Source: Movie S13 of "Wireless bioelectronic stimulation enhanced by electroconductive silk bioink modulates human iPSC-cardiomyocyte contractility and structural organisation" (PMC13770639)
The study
The authors make printable, electrically conductive hydrogels from silk fibroin and PEDOT:PSS, seed cardiomyocytes derived from human iPSCs (line SFCi55) on the surface, and test wireless electrical stimulation (WES) delivered through the glass dish bottom without electrodes touching the medium.

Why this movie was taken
It is one of four live calcium recordings (two gels, with or without WES). Here the gel is SF6PP26 (6 wt% silk, 0.26 wt% PEDOT:PSS), with WES from day 3 to day 8 (10 kHz carrier, 5 ms bursts at 2 Hz). Imaging was on day 8, in spontaneously beating regions, by widefield epifluorescence. Green is Cal-520 AM, a dye that brightens when intracellular calcium rises. Single panel; no clock or scale bar is seen in the supplied frames, and the frame interval is not stated. Whether WES was on during recording is not clearly stated. Many frames are duplicates; the VEED logo is a video-editor watermark that changes position.

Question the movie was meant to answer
How does the calcium signal behave over time and across the field in these cells?

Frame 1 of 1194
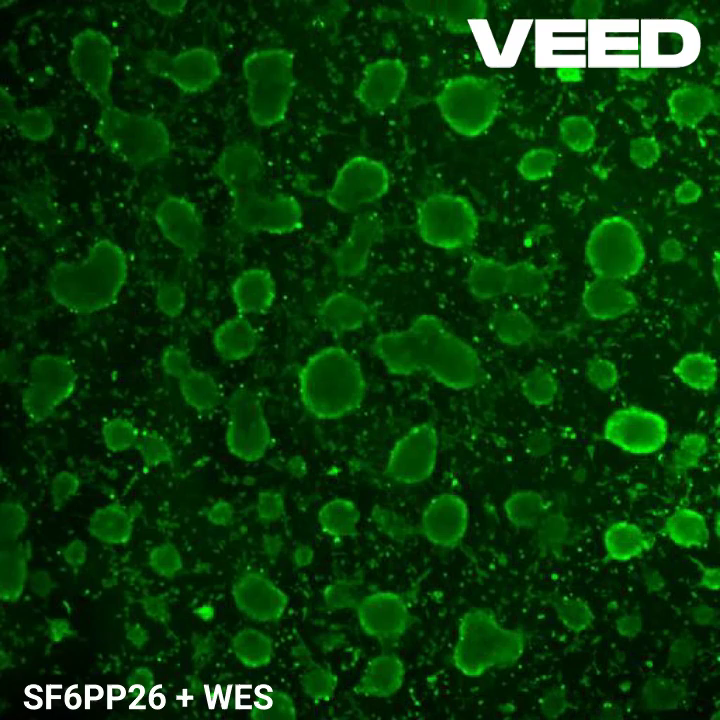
The human iPSC-derived cardiomyocytes have gathered into rounded or lobed islands on the silk-PEDOT:PSS gel, rather than spreading into a continuous sheet. The islands are probably multicellular aggregates, although individual cell borders are not resolved and there is no scale bar. Some islands touch or merge, and a few send out thin processes, but most are separated by gaps strewn with small fluorescent particles, probably cell fragments or debris.

In cardiomyocytes generally, each action potential opens L-type calcium channels, and the entering calcium triggers further release from the sarcoplasmic reticulum through ryanodine receptors. Calcium drives contraction, then SERCA and the sodium-calcium exchanger clear it. Many iPSC-derived cardiomyocytes also pace themselves, and gap junctions pass excitation between touching cells. Cal-520 should therefore flash with each beat, and the recording can show whether separate islands fire together or each keeps its own rhythm.

Most islands now give a dim, fairly even Cal-520 signal, compatible with rest between beats, while a few toward one side are clearly brighter. Those could be mid-transient, hold higher resting calcium, or simply carry more dye or thickness. Bright rims may reflect limited dye penetration into the aggregates. One frame cannot separate these, nor show beating or an effect of WES.

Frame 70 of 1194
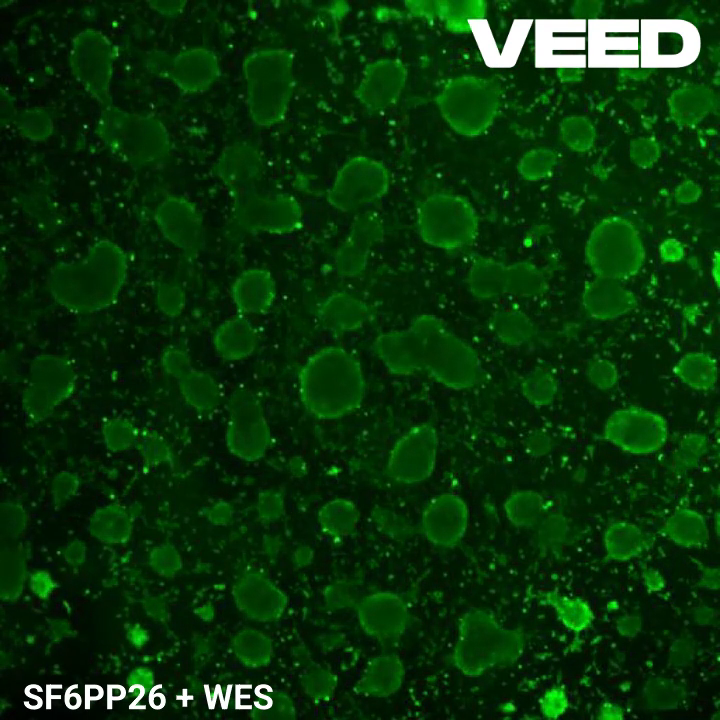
Separate islands are raising calcium at different times, so the field is not firing as one unit. A small cluster low on the right flares first and then fades. A neighbouring cluster with short processes follows about 30 frames later, going from dim to bright in about a dozen frames. Other small clusters light up later, near both side edges and along the bottom and top. This order could reflect independent pacemaking or a signal passing through thin processes or the medium; wide gaps and scattered timing make independent firing more likely.

The islands that began brightest dim progressively and more than most others. They were therefore probably on the falling phase of a calcium rise, as pumps and exchangers cleared it. The large islands elsewhere also dim, by about a fifth, which could be the tail of an earlier rise of their own or some bleaching.

Most large islands show no flash. They may be between beats or quiescent. Without a frame interval, ordinary beat transients cannot be told from slower calcium waves, possibly in non-myocytes.

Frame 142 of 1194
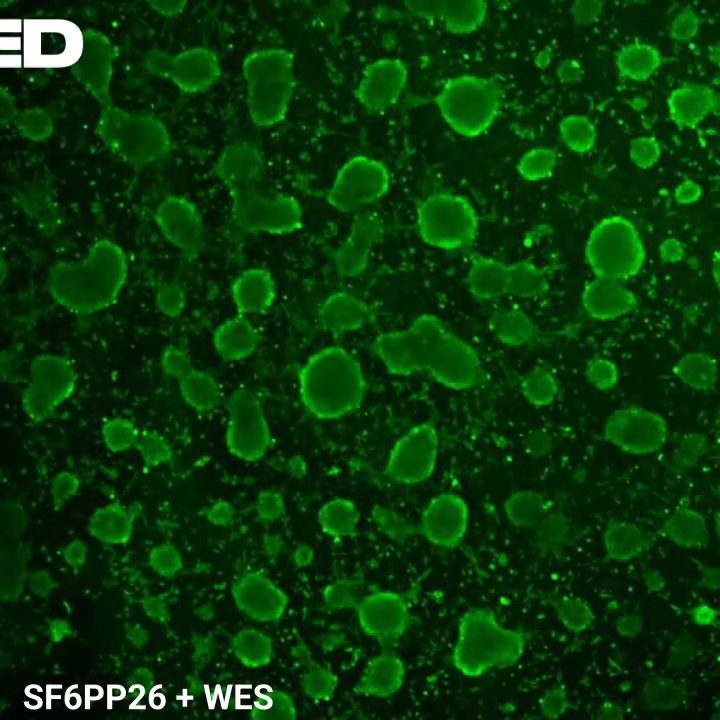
Most of the islands now fire a shared calcium transient, so the large ones that looked quiet were resting between events, and my earlier lean toward independent firing does not hold for them. A top-edge island flashes just before the rest. Upper-left islands come next, and within about six frames the rise has reached the centre, the far left and the large right-hand pair. The three-lobed island at the bottom and the upper-right islands come last, up to about 18 frames after the upper left, and are still bright as the first ones fade. This staggered order suggests excitation spreading across the culture, probably through gap junctions along thin cell bridges, some of which light up between islands. A common stimulus is possible, but would more likely start them together.

Cal-520 rises quickly and falls more slowly, as expected when channel opening and store release outpace SERCA and sodium-calcium exchange. Many islands remain above their starting level. Their rims stay brighter than their centres during the fall, perhaps because of dye loading or slower clearance.

A lower-right group, among the brightest at the start, keeps dimming and does not join, so it is probably uncoupled or refractory. A pair at the lower-left edge stays dark as well. Their silence also argues against a lamp fluctuation.

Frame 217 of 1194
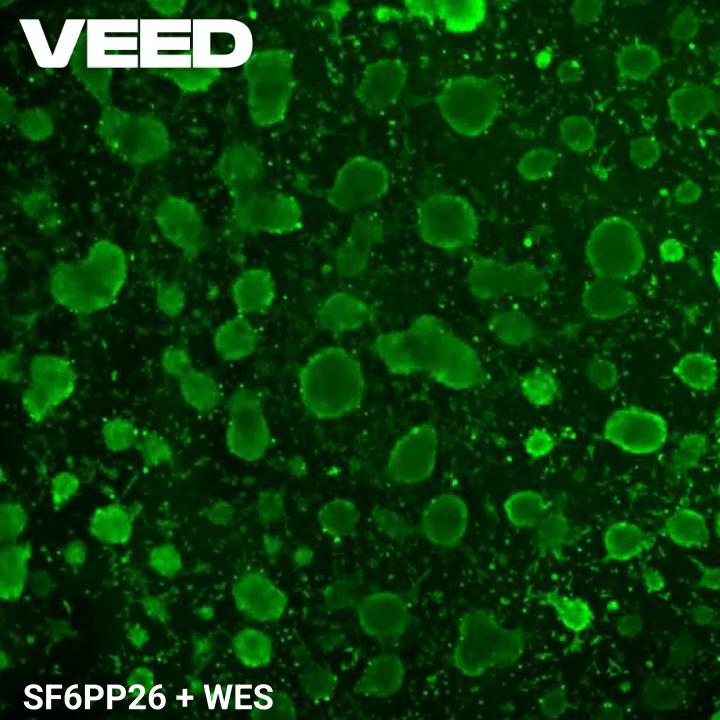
The lower-right islands were excitable after all. They fire as a separate group while the large islands elsewhere are still clearing calcium, so they are better read as uncoupled from the majority rhythm than as silent. A touching pair flashes first, both members together. By the next sample the large oval island and several neighbours toward the right edge have joined, suggesting a local pacemaker and rapid spread within a small coupled network. Each rises within about one sample and fades over several, consistent with fast release and slower SERCA and exchanger clearance. Other small clusters, including one with processes lower down, fire later still, probably at their own pace.

At the end, the next majority transient appears to be starting, but lower on the left than the last one. The lower-left edge pair, silent before, now leads; the far-left islands and a small one right of centre follow within a few frames, and the kidney-shaped and upper-left islands are just rising. Large islands on the right remain dim. The starting site may therefore move, although a top-edge island again fired several frames before the rest. Such different timings argue against one common pacing stimulus driving every island.

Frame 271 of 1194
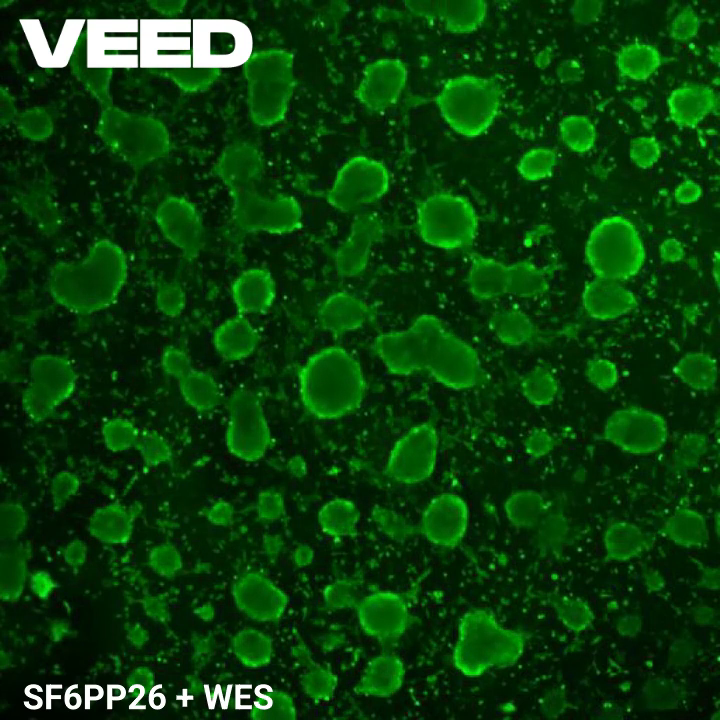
The majority network completes a second shared calcium transient. The rise crosses from the lower and far left instead of the upper left, yet the centre, the right and the network's edge follow in the same order as before. This fits spread through a coupled network whose starting site can move. The central and many right-hand islands jump from dim to bright within one sample. The small islands near the upper right and the three-lobed island at the bottom peak one sample later, when the left is already fading. That lag fits weak or indirect coupling at the network's edge. Thin strands beside the upper large island and around the two-lobed island brighten too, so living processes probably bridge some gaps, although conduction along them is not resolved.

Decay takes several samples, as SERCA and sodium-calcium exchange remove calcium. Island centres again dim before their rims, and the late-firing islands stay bright longest.

The lower-right oval and its neighbours fade throughout without joining. Having just fired, they could be refractory as well as uncoupled. At the end, a small lower-left cluster flashes alone, showing that local pacemaking persists.

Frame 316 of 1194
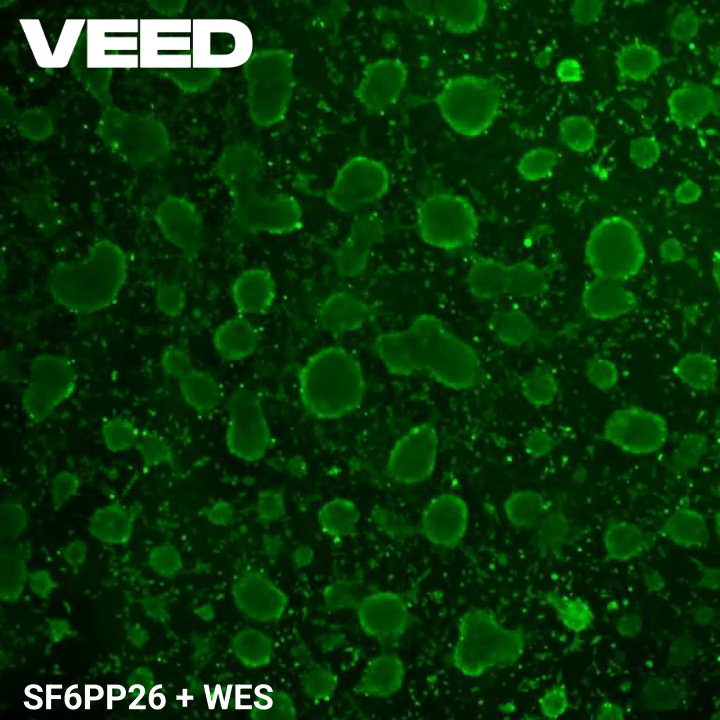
The majority network is now between beats: SERCA and sodium-calcium exchange are probably still lowering calcium in the large islands, which dim gradually without a new shared transient. The right-hand islands fall most because they peaked last, and the left-hand ones change little. The lower-right oval and its neighbours also stay quiet.

Against this resting background, small clusters fire one by one. One at the bottom edge toward the right flares first. A compact cluster near the upper right follows, then a tiny process-bearing cell or cluster below it lights up. Last, the process-bearing cluster near the first one brightens. The islands beside each do not follow, so these cells are probably poorly coupled and either pace themselves or release stored calcium spontaneously. The upper-right cluster is still bright at the end, but its peak is only about 15 frames old, and the network islands also kept more than half their signal for that long. It is therefore not clearly a prolonged event, and Cal-520 alone cannot identify the cell type. Their scattered timing again argues against a common pacing stimulus capturing every cell.

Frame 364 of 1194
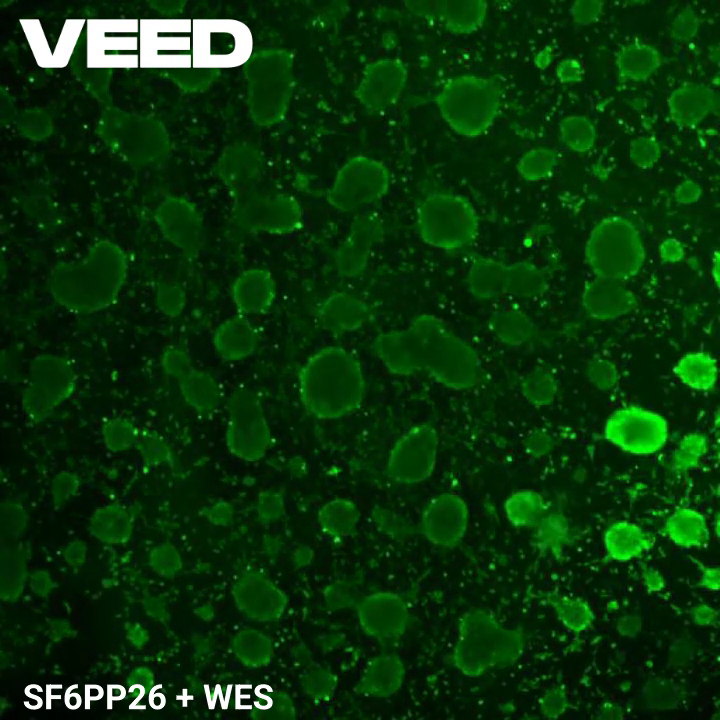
The lower-right network fires again while the majority network rests, confirming that this coupled group keeps its own rhythm. The oval island and four or so neighbours toward the right edge begin rising together, brighten further by the next sample, and are just starting to fade at the end. Fine processes in the gaps between them brighten too, so living cell bridges could carry the excitation, though its path is not resolved.

The touching pair just to the left rises only as the others begin to decline. If this is the pair that led the previous event, the order has reversed, weakening my local-pacemaker reading: the pair may pace itself, or be excited late through a weak link.

Beforehand, small clusters at the lower left and right flash, as does one beside the large right-hand pair. They could be separate pacemakers; timing alone does not show that any triggered the group. The large islands elsewhere stay dim, so this excitation does not capture them.

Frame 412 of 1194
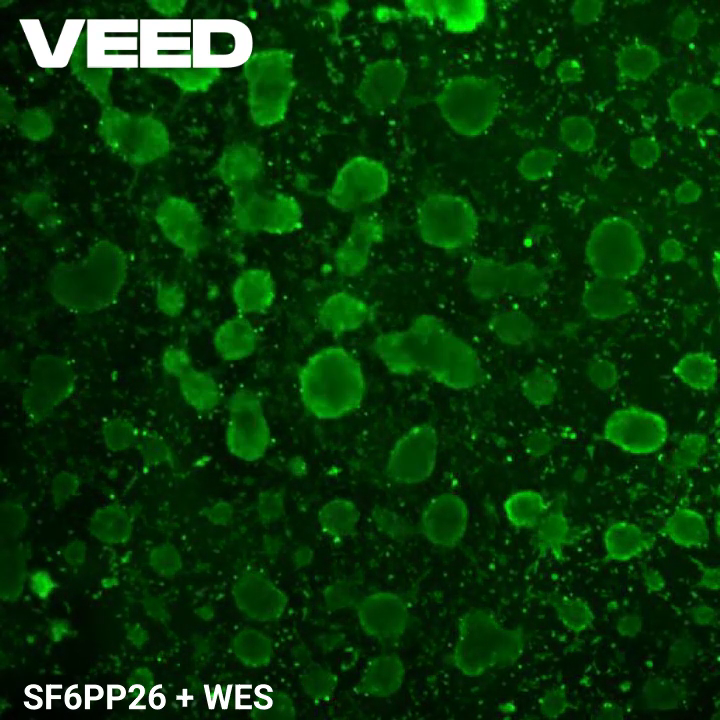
The majority network starts a third shared calcium transient just as the lower-right group recovers. Islands at the top edge flash first. One sample later the upper-left and central islands rise together, while those at the far left, right and bottom remain dim. The large kidney-shaped island has not joined and the lower-left edge pair stays dark, so this event begins in the upper or upper-left region, perhaps outside the field, as the first did and unlike the second. The top islands could have triggered the spread or fired independently just before it.

This start comes later after the second than the second came after the first, so the rhythm looks irregular if frames are evenly timed. That fits spontaneous pacemaking better than capture by a fixed-rate stimulus.

In the touching pair, the rounded member and its spiky partner rise together within about a frame, suggesting tight coupling between the two. In the oval and its neighbours calcium falls steeply, then slowly, as SERCA and sodium-calcium exchange presumably clear it. A small lower-left cluster flashes separately.

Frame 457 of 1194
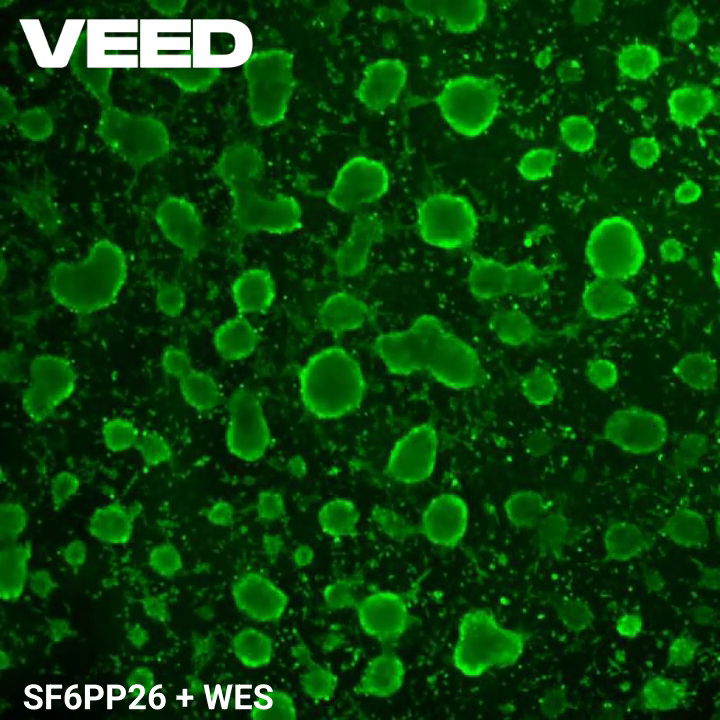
The majority network completes its third shared calcium transient, and excitation reaches the far-left kidney-shaped island and the large right-hand pair within one sample of the upper-left and central rise. The three-lobed bottom island follows a sample later, together with most of the small upper-right islands. The outermost upper-right island, the lower-left edge pair and a small island at the lower right come last, about 15 frames after the centre, staying bright as the upper-left islands fade. This order, with the periphery late again, favours conduction through a coupled network with slow or weak links at its edge. The edge pair led the second transient and trails this one, as expected if the front now arrives from the other side.

A fine strand with a small cell body brightens between the island below the two-lobed one and the right-hand pair, as does a short bridge from the two-lobed island to its upper neighbour. Both are plausible conducting paths, though the strand's signal does not show which way excitation travels.

The lower-right oval, its neighbours and the touching pair keep dimming throughout; being recently active, they could be refractory as well as uncoupled. Elsewhere the fall takes several samples and again leaves rims brighter than centres, consistent with slower calcium removal by SERCA and sodium-calcium exchange.

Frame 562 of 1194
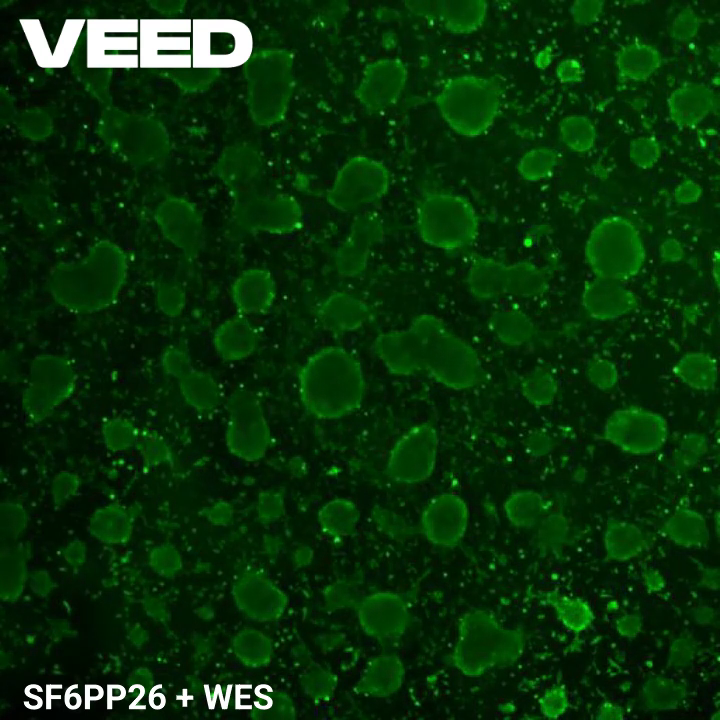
The majority network is recovering from its third calcium transient. Its islands dim sharply at first, most obviously the right-hand pair and the three-lobed bottom island, then fade slowly toward a low plateau. SERCA and sodium-calcium exchange presumably drive both phases, clearing most of the load early. The lower-right oval and its neighbours also show no clear new transient.

Small clusters again fire against this quiet background. The compact upper-right cluster and a small one near the lower-right edge brighten first. The edge cluster fades just as a process-bearing cluster to its left flares, while another at the bottom edge also becomes bright. A small body beside the upper-right cluster joins later. Such sequences could reflect weak coupling or coincidence, and the large islands beside them do not follow.

The process-bearing cluster rises in about 10 frames and halves in under 30, much as the network islands do, and calcium rises in its processes as well as its body. The upper-right cluster's fall is only slightly longer, and the edge cluster is slower in both phases. The edge cluster has now fired four times, 155 to 166 frames apart. Such regular, transient-like events make small self-paced, poorly coupled myocyte clusters likely, although store-release events in non-myocytes remain possible.

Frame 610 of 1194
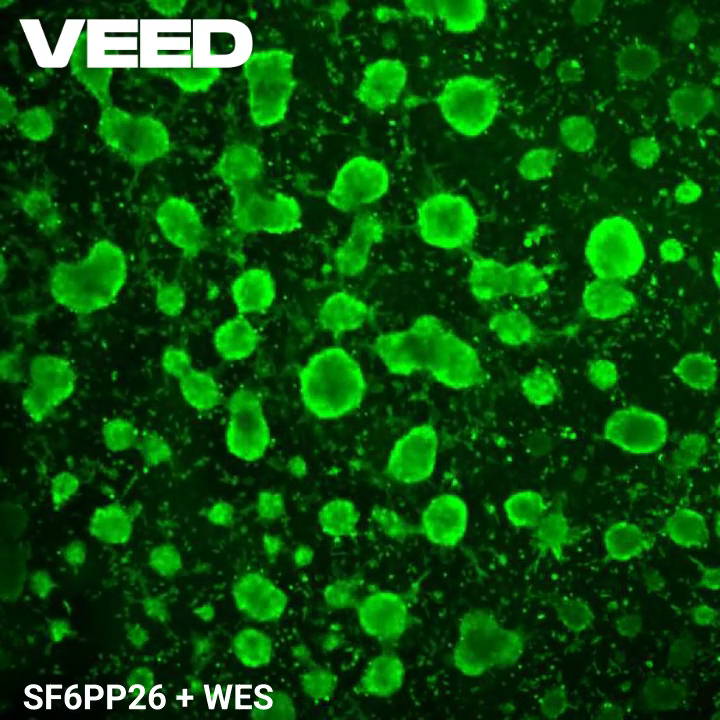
The majority network fires its fourth shared calcium transient, again shortly after the lower-right group. The oval island and its neighbours rise abruptly together and are already fading when islands across the upper field, centre, far left and right-hand pair jump within one sample. Top-edge islands are the most advanced, consistent with an upper source, while the three-lobed bottom island lags.

The lower-right group has now preceded all four majority transients, though with a variable lag, so I spoke too firmly of a separate rhythm: a weak, slow link is possible, as are two pacemakers with similar periods. The touching pair again fires after the oval, its two members rising together. This favours late excitation through a weak link over a leading pacemaker.

The latest majority interval nearly matches the previous one, both longer than the first, so the rhythm may be settling rather than erratic. Small lower-left clusters and one beside the right-hand pair flash before the network does. Neither that order nor the regularity shows pacing by WES.

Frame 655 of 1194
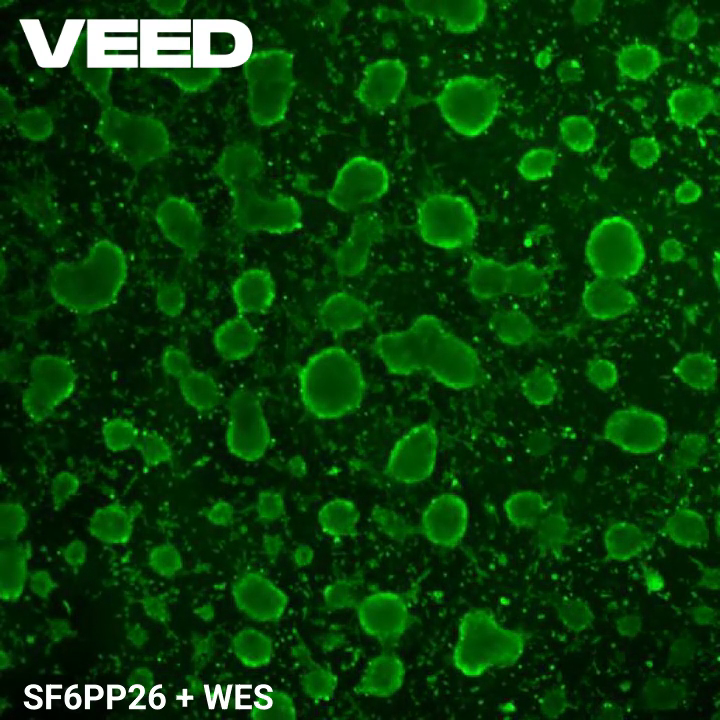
The majority network completes its fourth shared calcium transient, and excitation again reaches its periphery last. The three-lobed bottom island and the upper-right islands, still dim when the upper and central islands had fired, brighten over the next sample or two while the upper-left islands are already fading. The lower-left edge pair, nearly dark at the start, also lights up late and stays bright longest. Late firing on both sides fits spread outward through weak links when the start is in the upper field; having led the second transient, the pair can also start excitation itself.

Recovery then dominates: calcium drops quickly and levels off, as expected if SERCA and sodium-calcium exchange clear most of the load early. The oval group and touching pair keep declining, with the spiky member falling nearly to background while its rounded partner keeps a visible rim.

As the network quiets, a tiny process-bearing cell and small bodies near the upper-right and lower-right edges flash alone. Each has flashed before at its own interval, which fits small, poorly coupled, self-paced cells, still unidentified.

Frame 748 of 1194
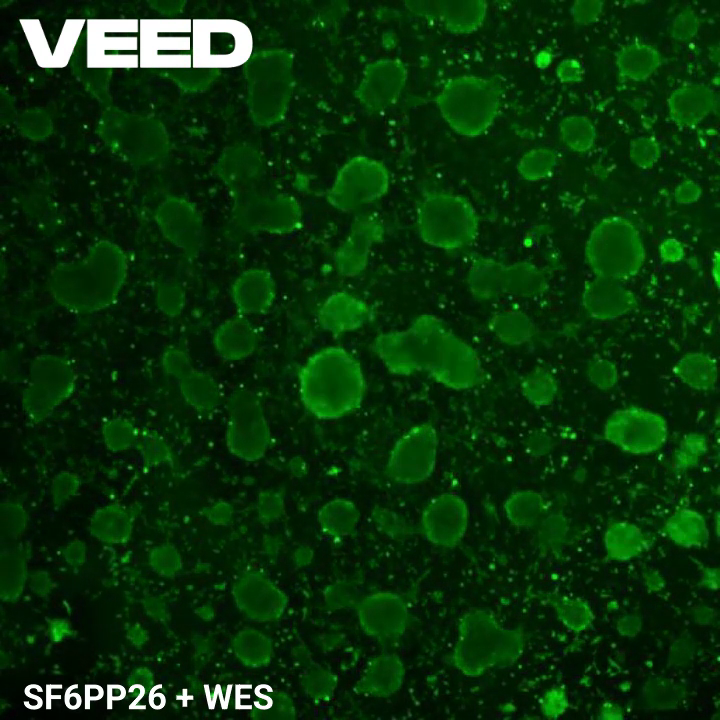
The majority network begins a fifth calcium transient, this time from its centre. The large round central island, the merged island beside it and the small island above brighten within one sample, while the top-edge, upper-left and far-left islands remain dim. After starts in the upper field and at the lower left, this strengthens the view that the leading pacemaker shifts, or that several sites compete. The interval is also clearly shorter than the previous two, so the rhythm had not settled.

The lower-right oval and its right-hand neighbours rise in the same sample, without the lead seen before. That could mean a weak link or two drifting pacemakers; the touching pair has not yet joined. The firing islands brighten through their interiors, so cells away from the rim respond too.

Earlier, the large islands slowly cleared calcium while the process-bearing and upper-right clusters flared alone and faded over several samples. The small cluster beside the right-hand pair again flashed about 30 frames before the network, though its larger neighbours stayed dim, so a trigger role is unproven.

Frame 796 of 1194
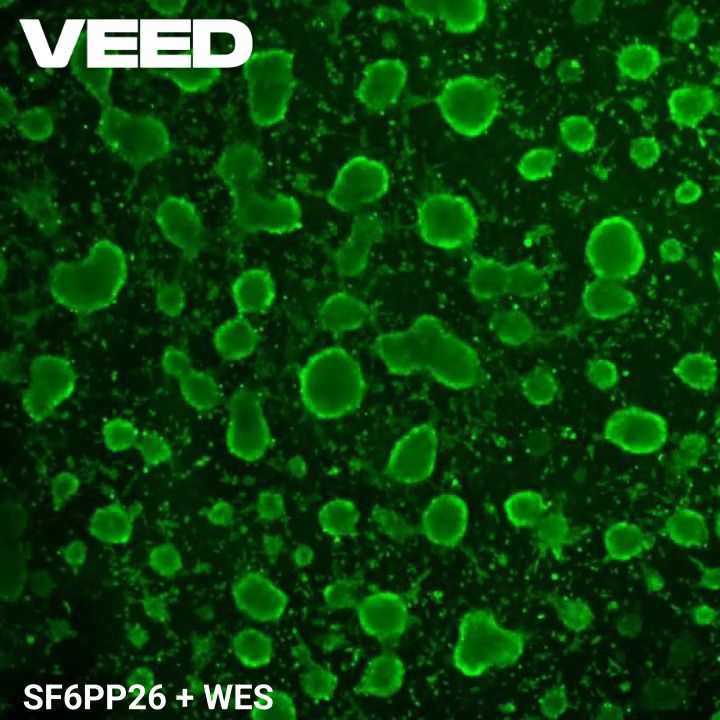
The majority network completes its fifth shared calcium transient, and excitation spreads from the centre to both sides. Islands across the upper field and centre, plus the large right-hand pair, jump within one sample, while the far-left kidney-shaped island, the three-lobed bottom island and the small upper-right islands rise a sample later. The kidney-shaped island previously fired with the upper and central islands, so its new lag fits a shifted starting site, whereas the bottom and upper-right lag persists, as expected of weak or indirect links.

The bridge to the two-lobed island and the strand with a small cell body brighten again with their neighbours. The oval group peaks alongside the majority, and the touching pair follows late, favouring delayed excitation.

The lower-left edge pair stays dark and fades slightly, as it did in the first transient. Having led one event, trailed two and missed two, it is best explained by its own pacing, an intermittent link to the network, or both.

Calcium then falls over several samples, centres before rims, presumably through SERCA and sodium-calcium exchange, with late-firing islands still brightest.

